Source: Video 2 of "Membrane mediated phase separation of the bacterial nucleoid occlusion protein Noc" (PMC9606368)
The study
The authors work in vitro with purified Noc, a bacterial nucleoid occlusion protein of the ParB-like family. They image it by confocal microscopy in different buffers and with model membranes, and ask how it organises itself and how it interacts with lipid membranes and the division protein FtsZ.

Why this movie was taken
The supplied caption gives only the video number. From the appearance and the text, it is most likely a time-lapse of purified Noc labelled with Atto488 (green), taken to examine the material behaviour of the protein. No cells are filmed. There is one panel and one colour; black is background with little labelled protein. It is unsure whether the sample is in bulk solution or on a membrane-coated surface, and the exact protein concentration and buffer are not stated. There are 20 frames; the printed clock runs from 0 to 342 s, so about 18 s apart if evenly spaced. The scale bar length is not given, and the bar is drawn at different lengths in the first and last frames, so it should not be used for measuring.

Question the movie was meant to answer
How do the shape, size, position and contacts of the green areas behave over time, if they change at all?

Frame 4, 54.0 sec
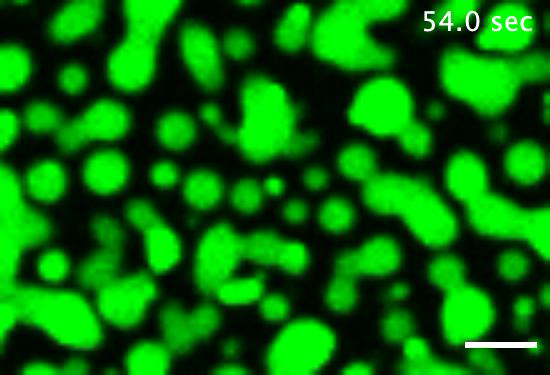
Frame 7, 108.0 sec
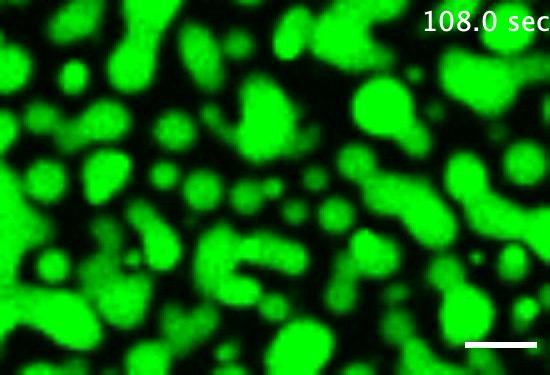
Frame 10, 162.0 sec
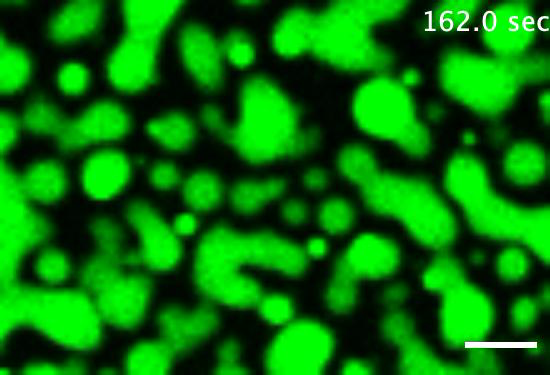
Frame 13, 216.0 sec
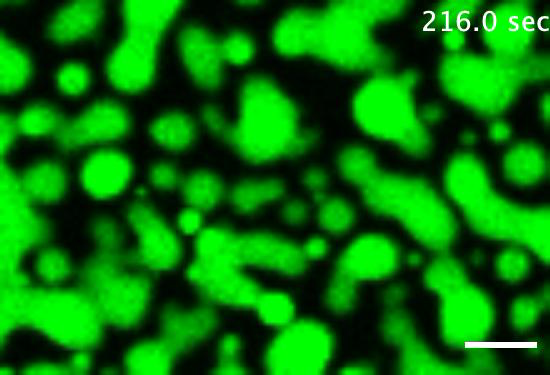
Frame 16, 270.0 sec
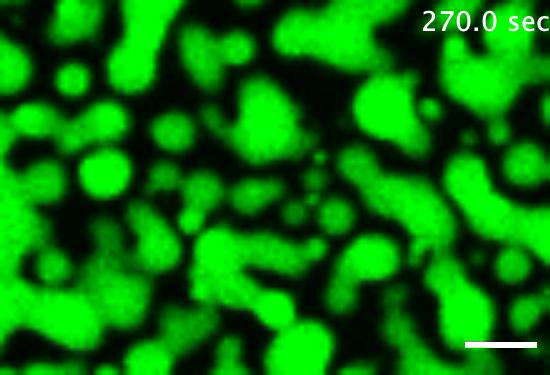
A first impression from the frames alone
Gap-landing droplets share a similar waiting time of roughly 70 s before a bridge to a neighbour shows. Seen: each droplet arrives bright, compact and separate, then barely moves. A bridge or partly filled notch appears about four frames later (around frames 7, 13 and 14-15) and widens over further frames. Newcomers landing on a host blend within one or two frames. Inference: contact is probably not set by random collisions. Each droplet may spread slowly on the surface until its foot meets its neighbour's, so wetting speed sets the delay. Draining of a thin dilute film is an alternative. Three cases at 18 s sampling make the shared value suggestive only.

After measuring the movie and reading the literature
Landing droplets show no shared waiting time
Some protein droplets that land beside others do link up over one to two minutes, but the apparent common wait of about 70 seconds mostly comes from the newcomers fading, because on a fixed brightness scale the delays differ or the link never forms.

Noc is a bacterial protein that condenses into droplets. New droplets keep appearing among settled ones in this film. The first reader saw three land in gaps and join a neighbour about 70 s later, and suggested that spreading sets a shared delay.

The key test came out against the shared delay. The three events are real, and by the usual measure, the darkest point of the gap relative to the dimmer droplet in the same frame, the agreement looks good: 7 of 9 newcomers cross 0.75 at 4-5 frames, one at 7 and one never. But newcomers fade, and a fading droplet makes its gap look filled. Fixing the scale at landing leaves crossings at 2, 4, 4 and 8 frames, and 5 of 9 do not cross in the frames followed. In three of those five the gap does not brighten at all. Of the reader's own cases, the first and third keep about four frames while the droplet at the C tip needs eight. In the broader count, 5 of 13 close pairs never join even on the favourable measure.

The delay also depends on the cut-off: 2, 4 or 6 frames for the first droplet. It and the third brighten steadily from the first frames; only the C-tip droplet pauses first.

Some results go against my reading. Newcomer gaps fill faster than matched gaps between old droplets by ratio (median rise 0.28 against 0.045, 9 against 8 pairs, p = 0.0006); in absolute brightness the difference is not significant (p = 0.14). The 4-5 frame crossings cover starting distances of 11-19 px, so similar spacing does not explain them, as I first thought. Several saddles do brighten in absolute terms, so the joining is not all artefact.

Spreading as the cause is untested. Some newcomers fade while their half-maximum radius widens, but fading alone can do that, and on free sides the named droplets hardly advance. No xz images or surface comparison exist. Video 3 shows 45 of 251 newcomers joining, less often with distance, at delays of 1-12 frames, but its probable 2 min step cannot test 70 s.

The source paper reports fusion and wetting without this timing; figures 1-4 and both supplements were checked, though the Supp. Fig. 2 image could not be opened. Contact-line bridging of sessile drops is known. Seen: variable filling of gaps. Untested: liquid contact and its cause.

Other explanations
1) A shared delay set by spreading (~10%). For: A and C at about 4 frames; isolated newcomer G fades 181 to 80 while its half-maximum radius widens 5.7 to 8.1 px, with I 6.8 to 8.0 and J 6.5 to 8.3. Against: 5 of 9 do not cross on a fixed scale; on free sides of A, B and C edges barely advance (A 7.8 to 8.2, B 9.3 to 9.9, C falls, 7 directions only) and absolute contours shrink; I and J widen but their gaps do not fill.
2) Variable spreading or flattening without a shared time (~30%, compatible with the main explanation). For: fading plus half-maximum widening. Against: a fading peak also widens the half-maximum; no xz.
3) Blur alone (~10%). Wide pinhole, 2.6-4 Airy units. Against: absolute saddles rise in A (101 to 143), B (123 to 152), C-upper (80 to 158), H (79 to 122) and E (81 to 108) in 4 frames. My blur-superposition subtraction was unstable and decides nothing.
4) Film drainage (~5%). For: B's plateau. Against: steady rise in A and C.
5) Random collisions (<5%). Little sideways motion, apart from the C-case by eye.

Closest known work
Nearest opened: PMC9606368 (source): same droplets, fusion and wetting reported; no timing of landing to bridging. Left as new: only a small, mostly negative timing measurement.
PMC10673007 (opened, passages): sessile-drop coalescence review; wetting drops first touch at their contact lines and wettability affects bridge growth. Differs: mostly macroscopic drops, bridge growth after contact rather than landing-to-contact delay.
PMC8514506 (opened, passages): condensate fusion times about 0.03-1.8 s at R = 3 um; other proteins and method.
PMC11919390 (opened, passages): sessile condensates on membranes and glass, optical distortion near small droplets; not timing.
PMC13256346 (opened, word search found no match): wetting theory with mobile tethers.
PMC9718839 and PMC10439220 (abstracts only): Tanner-law spreading of phase-separated droplets; attraction, draining and merging of droplets on oil-impregnated surfaces.

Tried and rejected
My own first reading, that similar spacing explains the agreement and that landing does not change the filling rate, was weakened by checks: 4-5 frame crossings span 11-19 px, and newcomer gaps fill faster by ratio than old ones. Fading was then tested and removes most of the agreement. Also: connectivity thresholds confounded by overlap; blur subtraction unstable; summed intensity contaminated by neighbours and clipping. Drift, repeated or spliced frames not seen. Slow field-wide change exists: bright-area fraction 0.43 to 0.51, bright median 213 to 203.

